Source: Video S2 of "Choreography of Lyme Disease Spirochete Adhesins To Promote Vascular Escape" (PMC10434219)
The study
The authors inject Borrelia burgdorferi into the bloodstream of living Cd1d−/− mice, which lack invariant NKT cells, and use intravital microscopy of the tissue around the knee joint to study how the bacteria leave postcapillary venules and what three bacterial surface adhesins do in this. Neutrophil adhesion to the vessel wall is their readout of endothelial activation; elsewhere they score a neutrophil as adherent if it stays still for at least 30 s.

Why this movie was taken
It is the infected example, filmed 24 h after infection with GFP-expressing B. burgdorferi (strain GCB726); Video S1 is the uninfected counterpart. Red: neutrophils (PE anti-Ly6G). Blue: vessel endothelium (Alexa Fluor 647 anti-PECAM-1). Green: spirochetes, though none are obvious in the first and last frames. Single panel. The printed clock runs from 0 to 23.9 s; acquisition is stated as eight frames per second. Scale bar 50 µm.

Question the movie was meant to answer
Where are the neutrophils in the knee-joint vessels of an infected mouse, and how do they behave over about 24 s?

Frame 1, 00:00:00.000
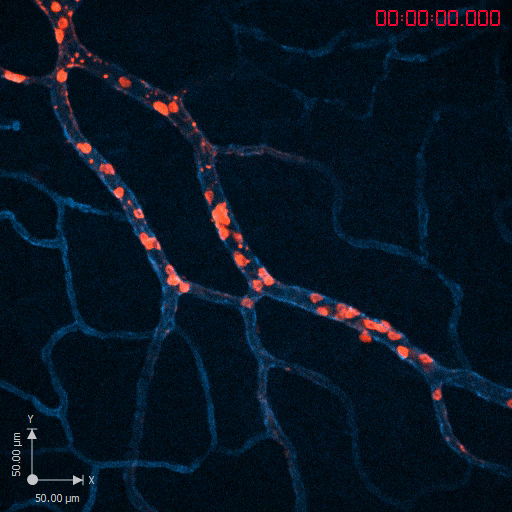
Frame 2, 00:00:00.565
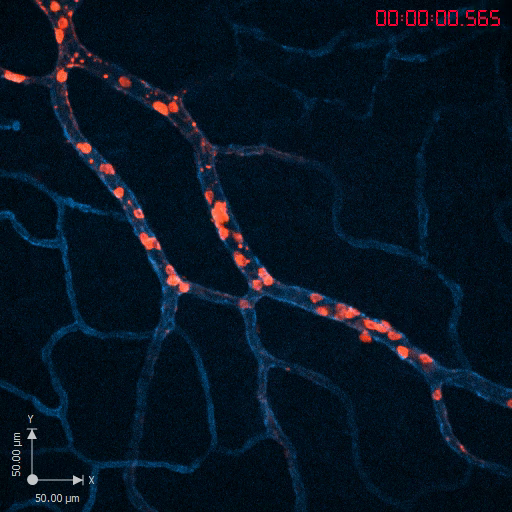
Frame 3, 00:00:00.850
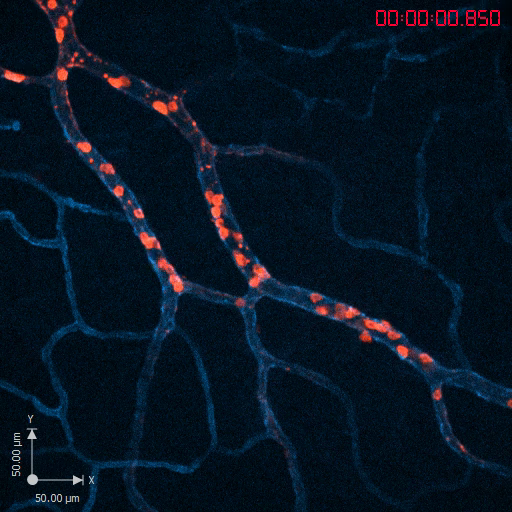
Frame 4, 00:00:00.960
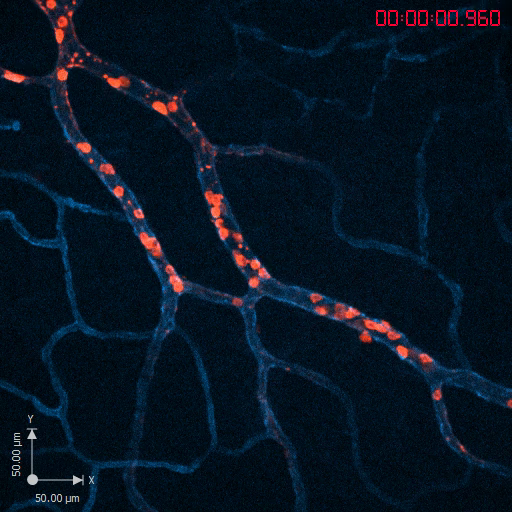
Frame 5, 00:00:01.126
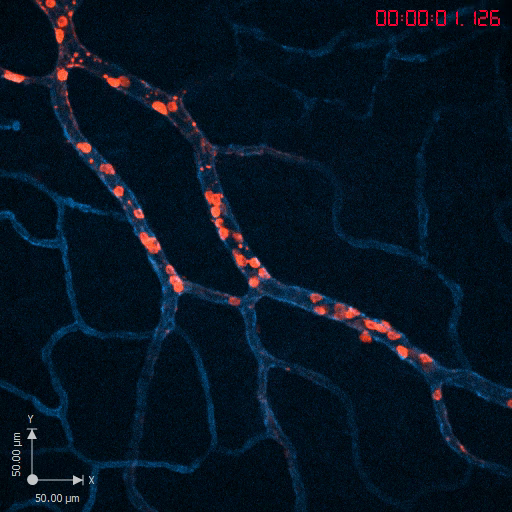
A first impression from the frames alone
The crowd seems to be supplied by neutrophils already rolling, not by capture in this field. Seen: vessels joining the two lower junctions from below carry almost no Ly6G-positive cells, and new cells appear mainly from the lower right venule, already rolling. The left venule appears to receive its cells through the connecting vessel. About three enter or cross it in 24 s. At about 2 µm/s and a length of roughly 240 µm, transit takes about 2 min, so that rate could roughly sustain the ten or so cells there. At the upstream edge I can follow only one clear entry, with another cell near the edge late, while several leave past the upper junction. Inference: first capture happens mostly upstream and rolling cells are handed from venule to venule, perhaps as a passing pulse. Fast free cells missed at 8 images per second could also be caught here unseen.

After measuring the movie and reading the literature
Rolling neutrophils pass between venules; main supply undecided
In one 24-second film of an infected mouse knee, four neutrophils were seen to leave one venule along the wall and reach the neighbouring vessels' shared junction, but only one was seen to enter upstream and the film cannot see fast free cells, so what mainly supplies the crowd is undecided.

The test this idea needs most came out against it. To say that cells are handed on rather than caught here, the film must be able to show a fast free cell. I added artificial cells to the frames: my detector found 52 of 72 unsmeared ones in the venules, 4 of 72 smeared over 50 px and 0 of 72 over 100 px. Not seeing capture from fast flow is therefore uninformative.

The second test, a budget, is also unfavourable or silent. One cell enters the lower right venule at the image edge, while four leave it: two into the central venule and two to the junction and connector mouth. Three leave the field. Numbers this small are compatible with balance (p=0.38 and 0.63), with a passing pulse, or with unseen arrivals. Detected cells in that venule fell by 1.4 rather than the three predicted, but cells merge and dim.

What is seen is simpler. Two of three side vessels are nearly empty and the third holds one immobile neutrophil. Emptiness says that cells do not roll there, not that none are delivered. Of three cells at the connecting vessel, two cross and one stops at its mouth; two of the three are traced from the lower right venule. Wall-bound neutrophils are thus passed between joined venules in this film.

Rolling is uneven: median net speed is 1.3 um/s over 49 tracks, 15 of them nearly still, with sudden skips. Of five sudden appearances inspected, four have a likely visible source and one, at frame 53, has none before it appears at the edge of a bright cell. One transit time from 2 um/s is only a rough guide.

The uninfected film has one neutrophil and cannot test supply. One infected animal, one field and 24 s were examined, so nothing here extends to other mice or to the role of infection.

The paper shows this field in Fig. 2B and scores stationary cells; I found no flux analysis in the parts read. The nearest opened study already shows rolling in venules and not in capillaries; another places adhesion at capillary-to-venule transitions. What is left as new is a small description of cells shared at one junction. Handoff is seen; its dominance, the site of first capture and any pulse are untested. Minutes of faster imaging, with the upstream venule in view, would decide.

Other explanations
(a) Capture in the field from fast flow. FOR: fast cells would go unseen (0 of 72 at 100 px); frame 53 cell; venule count falls less than the visible budget predicts (1.4 versus 3). AGAINST: 4 of 5 sudden appearances have a likely source. As the main supply about 0.3; as an occasional event about 0.6.
(b) Delivery by the nearly empty side vessels without rolling, a form of (a). Emptiness is weak evidence, as quick carriage leaves vessels empty most of the time. AGAINST: no cell is seen to emerge from them, though the frame 1 junction cell has unknown origin. About 0.15.
(c) Passing pulse. FOR: exits exceed entries. AGAINST: p=0.38 and 0.63; dimming and merging. About 0.3, compatible with handoff.
(d) Artefact. Clock gaps, a 1.6 px shift at frame 74 and a refresh about every 74 frames in both movies affect jumps, not the followed passages. About 0.03.

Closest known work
Nearest opened: PMC5438556 (passages). Same: rolling in venules, absent from capillaries. Different: ear skin and cremaster, no junction budget in passages read. Left as new: only the description of 4 cells passing a junction in one infected knee.
PMC6008471 (opened, passages): adhesion concentrates at capillary-to-venule transitions and expansions; mainly an in vitro device.
PMC4686178 (opened, passages): same knee model; the passages compare spirochete dragging with leukocyte rolling and give no neutrophil flux.
PMC7220926 (abstract opening only, not opened): neutrophils alternate branches at capillary bifurcations.
Classic primary and secondary capture studies are leads from memory, not retrieved.

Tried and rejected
Automatic track starts as a capture count: 42 long starts after frame 5, nearly all beside existing cells. Transient detector as proof of no free cells: failed its own test at 50-100 px smear. Common hidden time gap at frame 74: 1 of 32 spanning tracks jumps 18 px and the other 31 jump 1.0-4.5 px including the 1.6 px shift; a few cells seen to jump in kymographs were not linked. Detected-count fall as real loss: not accepted, because of dimming and merging.

